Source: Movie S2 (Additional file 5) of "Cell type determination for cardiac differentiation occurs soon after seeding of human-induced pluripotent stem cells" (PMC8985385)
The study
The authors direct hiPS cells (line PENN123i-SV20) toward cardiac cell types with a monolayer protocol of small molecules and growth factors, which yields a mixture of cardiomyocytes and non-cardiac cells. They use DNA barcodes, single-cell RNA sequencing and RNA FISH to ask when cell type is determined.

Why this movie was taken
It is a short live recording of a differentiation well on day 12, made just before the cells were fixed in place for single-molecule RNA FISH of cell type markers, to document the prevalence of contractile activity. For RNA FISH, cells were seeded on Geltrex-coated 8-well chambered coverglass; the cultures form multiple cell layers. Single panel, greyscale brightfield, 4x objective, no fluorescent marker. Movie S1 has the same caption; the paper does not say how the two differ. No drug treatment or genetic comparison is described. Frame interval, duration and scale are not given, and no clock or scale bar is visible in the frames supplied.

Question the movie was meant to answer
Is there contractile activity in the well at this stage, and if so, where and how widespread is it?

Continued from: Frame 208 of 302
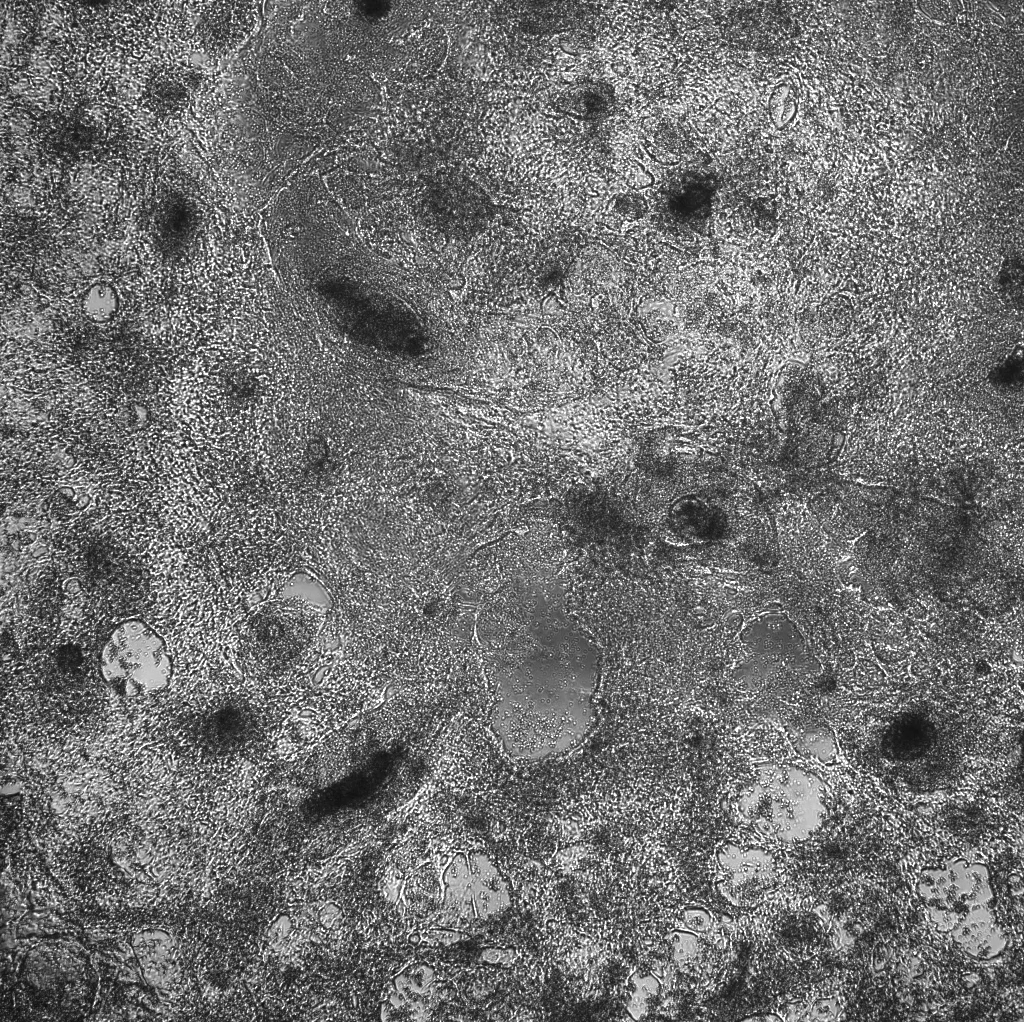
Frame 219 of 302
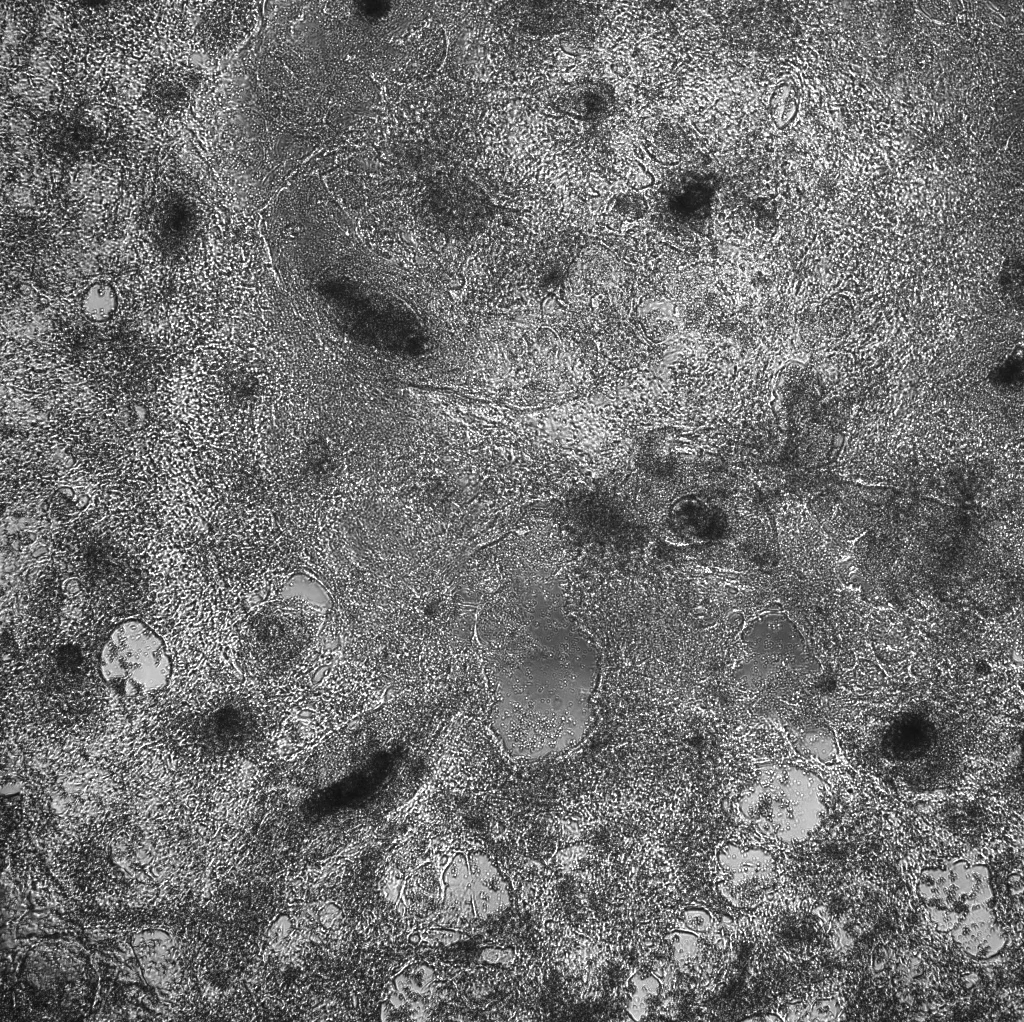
The left side finishes relaxing, and release passes through the centre and lower right, while the upper and far right remain shortened. The rounded aggregate and oval gap return to rest early in the interval. The patch below the elongated mass then slips back from the middle, and its ring dissolves into a dark smear. The tissue around the central opening and the round, dark aggregate in the lower right also lose most of their displacement. The far-right pucker keeps its dark centre, with its strand ending in the same place.

The ring is gone about ten frames after it appeared, as in the beat before, which again fits tissue stretched only until its pulling neighbour lets go.

The repeat of this left-to-right release, with the far right last, supports paced beating in which regions share a trigger but differ in how long they stay shortened. Calcium clearance, action potential length or load may differ between them. At this stage contraction persists only on the right, but that reflects the phase of the beat rather than confinement of beating to separate patches.

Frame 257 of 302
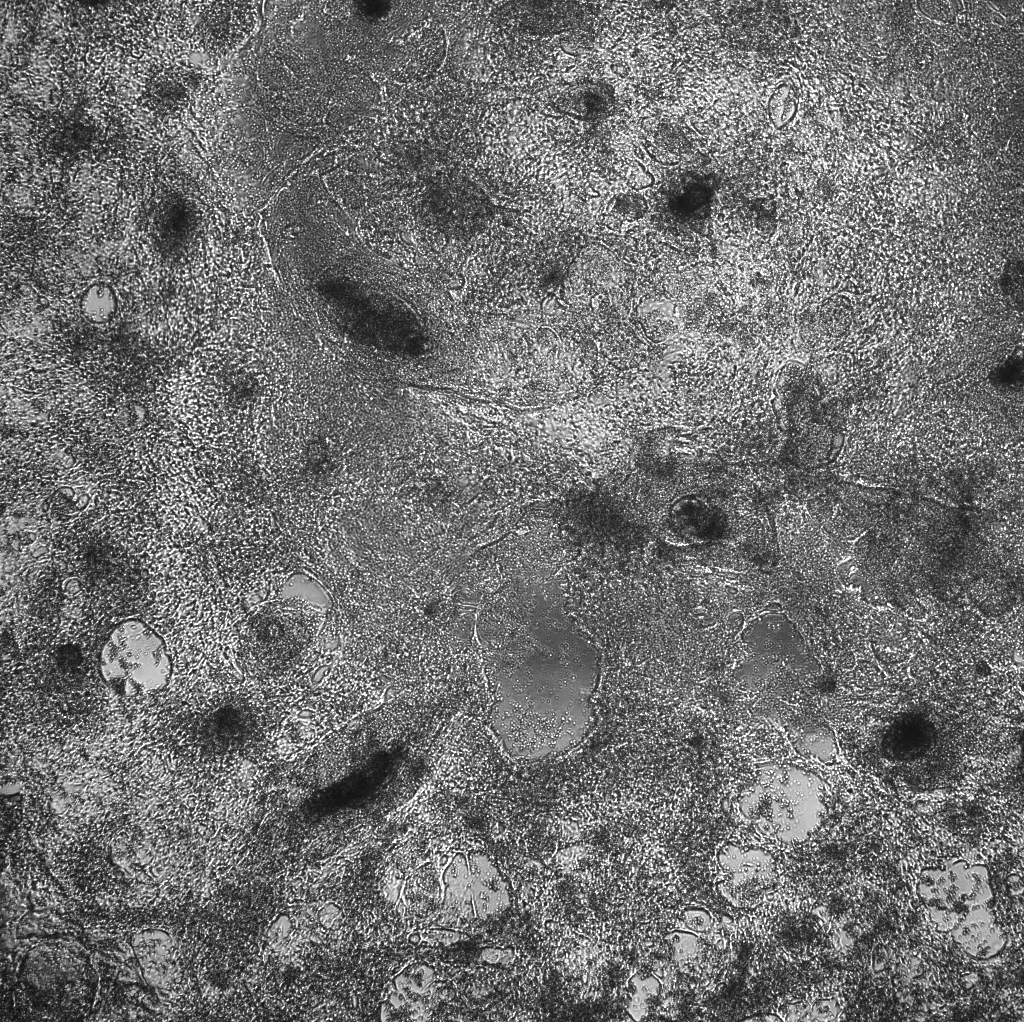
The right side relaxes, the sheet rests, and the left begins the next beat in the last few frames. The upper-right tissue lets go near frame 222, and the far-right pucker near 225; the pucker loosens and its strand again reaches farther outward, as expected once calcium falls and stretched tissue recoils. Nothing then moves beyond noise for over 25 frames.

At the end the upper-left corner moves first, and the left side is part-way through its shift: the rounded aggregate is being pulled toward the lower part of the field, the oval gap is starting to follow, and the tissue below it darkens. The far right is still open.

Comparing the onsets at the same stage, the last three intervals are about 65, 63 and 66 frames. The small variation is typical of a spontaneous pacemaker and shows that each beat is a separate event. The start in the same corner, with the right at rest, again places the source at or beyond the upper-left edge of the field. Irregular stromal pulling would not give this combination of timing and place.

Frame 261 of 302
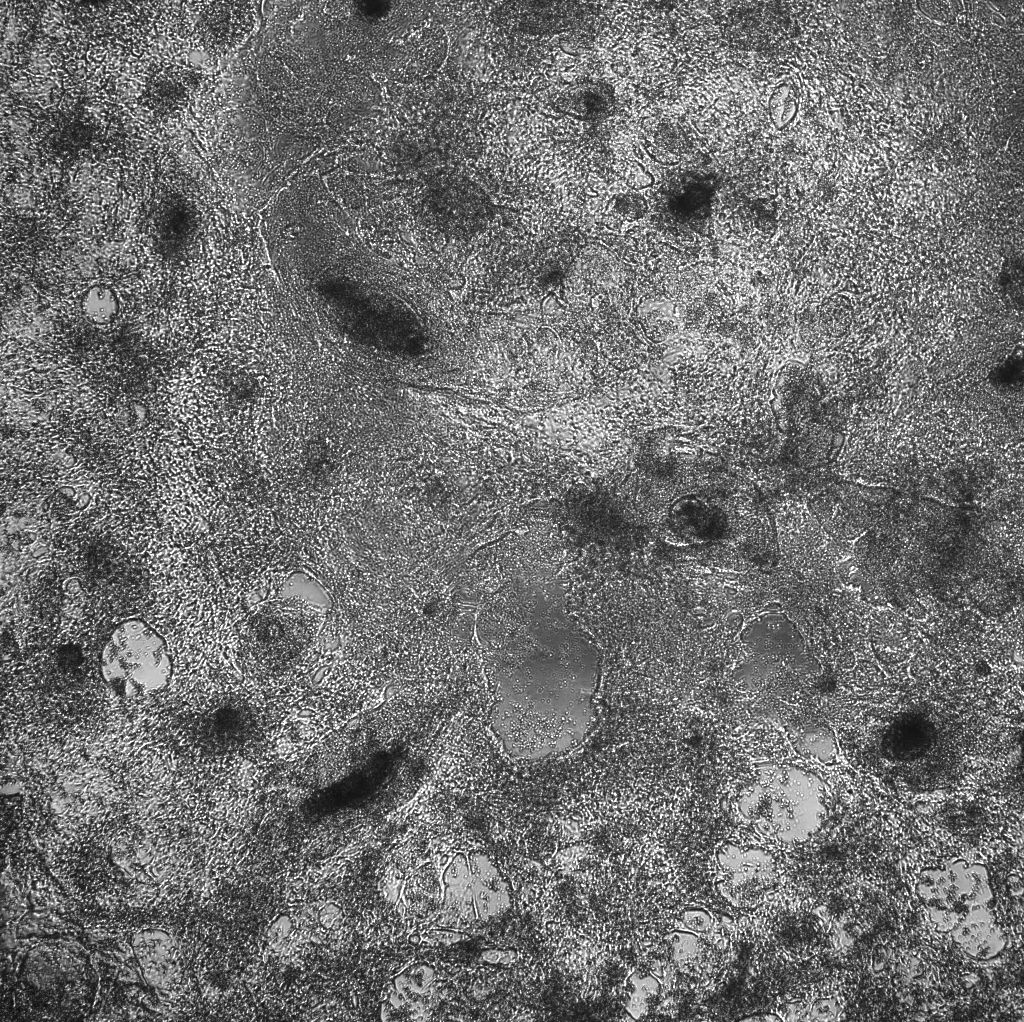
The contraction spreads from the left across most of the sheet. The rounded aggregate doubles its shift toward the lower part of the field, the oval gap moves inward with it, and the elongated mass is tugged slightly toward the left. The central and upper-right tissue are close to full shortening by the end, the lower-right tissue and its gap are about half-way, and the far-right pucker is beginning to draw in. More than half of the field is clearly displaced.

Tissue above the elongated mass, toward the middle of the sheet, also gathers into small dark patches. The active area is therefore much wider than the left and far-right sites that are easiest to see, although some of these cells may only be pulled.

This spread takes only a few frames, follows the same left-to-right order as before, and covers regions with different textures and thickness. It fits excitation passing between coupled cardiomyocytes, each region shortening as its own calcium rises. The central opening's margins and the lower elongated mass move only slightly.

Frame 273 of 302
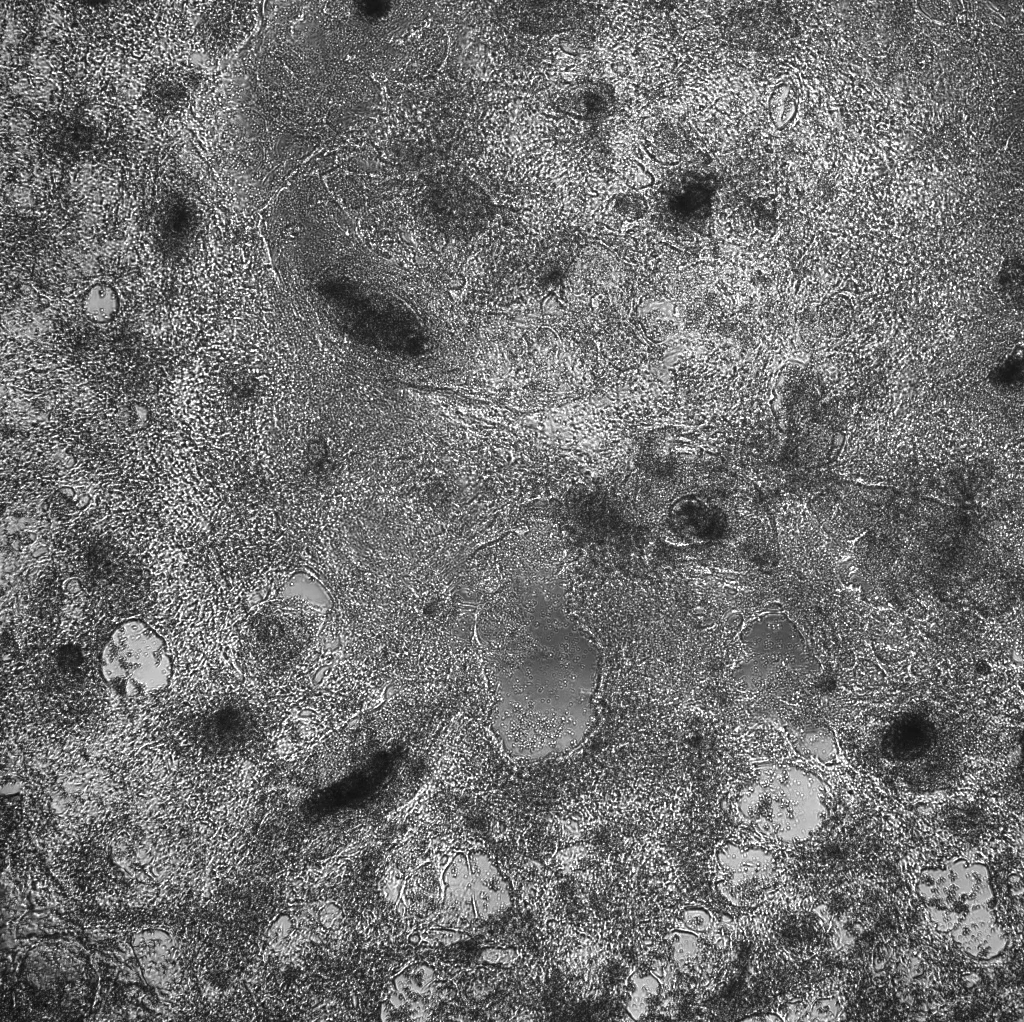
The far right completes its fifth observed shortening, and the left then starts to relax. In the first few frames the pucker draws into a darker, star-shaped centre, the strand running into it ends farther back, and the lower-right tissue with its round, dark aggregate finishes moving. About 60% of the field then holds its displaced position together.

Near frame 270 the oval gap and rounded aggregate take their small extra step toward the middle of the sheet, and then slide back outward. The patch below the elongated mass meanwhile shifts toward the middle and changes from a dark smear to a ring. This combination has now appeared near frames 82, 145, 208 and 273, 63 to 65 frames apart, each time as the left slackens and the right still pulls.

So fixed an order supports one pacing source with delayed spread through coupled cells, although mechanical triggering would also fit. The ring is probably stretched tissue passing through focus, not a contraction that follows the far right. The central opening moves little.

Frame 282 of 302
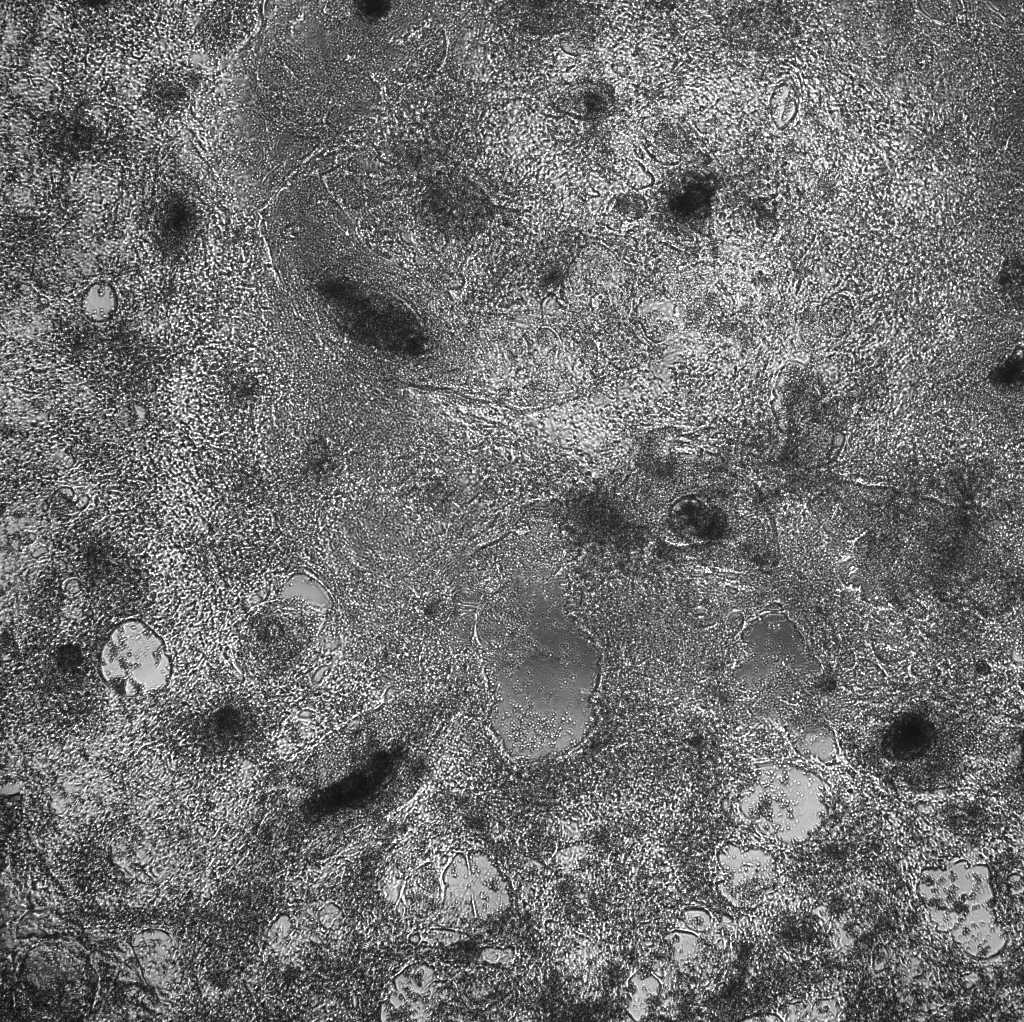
Relaxation passes across the left, centre and lower right, while the upper and far right stay shortened. The oval gap and rounded aggregate return almost to rest. The patch below the elongated mass loses its shift toward the middle, and its ring dissolves into a dark smear. The central tissue gives up more than half of its displacement, and the round, dark aggregate and neighbouring gap in the lower right slide back too. The far-right pucker keeps its dark, star-shaped centre with strands converging on it.

The same staggered release was caught near frames 155 and 219, so it recurs with the beat. Regions that share a rhythm evidently stay shortened for different times, through differences in calcium clearance, action potential length or load.

The ring disappears as the central tissue lets go, which supports the reading that it forms when slack tissue is stretched.

The margins of the central opening move very little in any phase. Weak or isometric activity there cannot be excluded, nor can non-cardiac cells that simply do not contract.

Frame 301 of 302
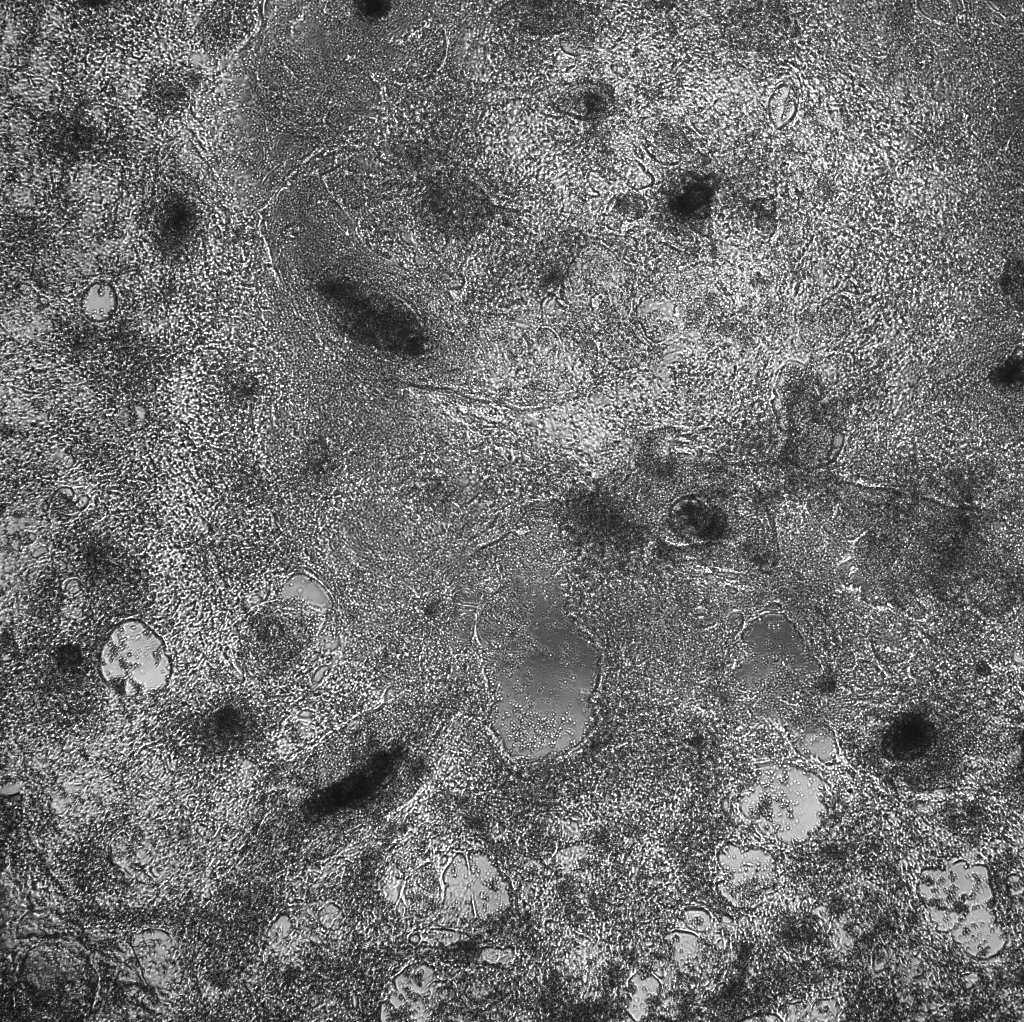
The right side relaxes last, and the sheet comes to rest. The upper-right tissue lets go near frame 289, and the far-right pucker near 291; its dark centre softens, the strand running into it reaches farther outward, and it then stays open. The likely cause is again calcium clearance, detachment of cross-bridges and recoil of stretched tissue. The last small displacements at the centre and lower right fade as well, and the left stays quiet. By about frame 296 no region moves beyond noise, as expected in the rest phase.

Releases on the far right came near frames 31, 97, 161, 225 and 291, so relaxation keeps the same beat of about 65 frames as onset does.

The culture therefore contracts repeatedly and rhythmically on day 12, and each beat displaces about 60% of the field, from the upper left to the far right. Its order favours shared pacing with delay, though mechanical triggering remains possible. Still areas may hold non-cardiac cells or well-anchored cardiomyocytes, and moving areas may include passengers; motion cannot distinguish them, whereas marker RNA FISH could.

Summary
By day 12, this hiPS-derived sheet beats as a largely connected tissue. No marker identifies the cells, but quick, repeated, reversible shortening strongly suggests cardiomyocytes. In such cells, calcium released after depolarisation switches on the sarcomeres, and clearing it lets stretched tissue recoil.

The movie opens during one beat and shows four more from their start, near frames 61, 126, 190 and 256. Intervals are 63 to 66 frames. Each beat runs in the same order. The upper left and left side contract first, the centre and upper right follow, then the lower right, and a star-shaped pucker on the far right gathers last, about five frames after the left. Almost two-thirds of the field is then displaced at once. The left releases after about 18 frames of shortening, the centre and lower right follow, and the far right releases after about 29. As the left slackens while the right still pulls, a small patch below the upper elongated mass is carried toward the middle and sharpens into a ring (near 82, 145, 208 and 273). The whole sheet then rests for roughly 25 frames and regains its form.

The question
Yes, there is contractile activity, and it is widespread. The movie answers this clearly for presence and location, and less clearly for how many cells contract. At full contraction about 60 to 65% of the field is visibly displaced, against under 1% between two resting frames. The largest motion is on the left, where a rounded aggregate moves by about a tenth of its width. The central opening and the lower elongated mass hardly move, which excludes whole-field drift. Displaced area is not a cardiomyocyte count: moving tissue may be dragged, and still tissue may be non-cardiac or contractile but anchored. The other recording with the same caption, Movie S1, shows two much weaker events about 110 frames apart that displace about a tenth of its field, so prevalence differs between recordings. Without a frame interval, beats per minute cannot be given.

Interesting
1. The contraction crosses the field from upper left to far right with a lead that repeats in all four complete onsets. This could mean conduction from a pacemaker at or beyond the upper-left edge, slowed by mixed tissue, or mechanical triggering. I am confident of the order, not of the cause, because contraction need not follow the order of excitation in such sheets [PMC7511828]. Calcium or voltage imaging, a gap-junction blocker and a cut across the path would separate these.

2. Relaxation crosses more slowly than contraction, so the far right stays shortened about 29 frames against 18 on the left. A conduction delay alone cannot do this. Longer action potentials, slower calcium clearance or a different load could. Voltage and calcium imaging with traction measurement would tell.

3. The ring-forming patch and the upper elongated mass are tugged toward the left at onset and toward the middle as the left relaxes. Unequal timing therefore probably makes regions stretch one another; multiphasic motion of this kind is known in hiPSC-cardiomyocyte layers on rigid surfaces and disappears on soft ones [PMC9299844]. Repeating the recording on a soft gel, with a focus series, would test this. Aligning a strain map with RNA FISH for TNNT2 and a stromal marker would show which moving regions hold cardiomyocytes.

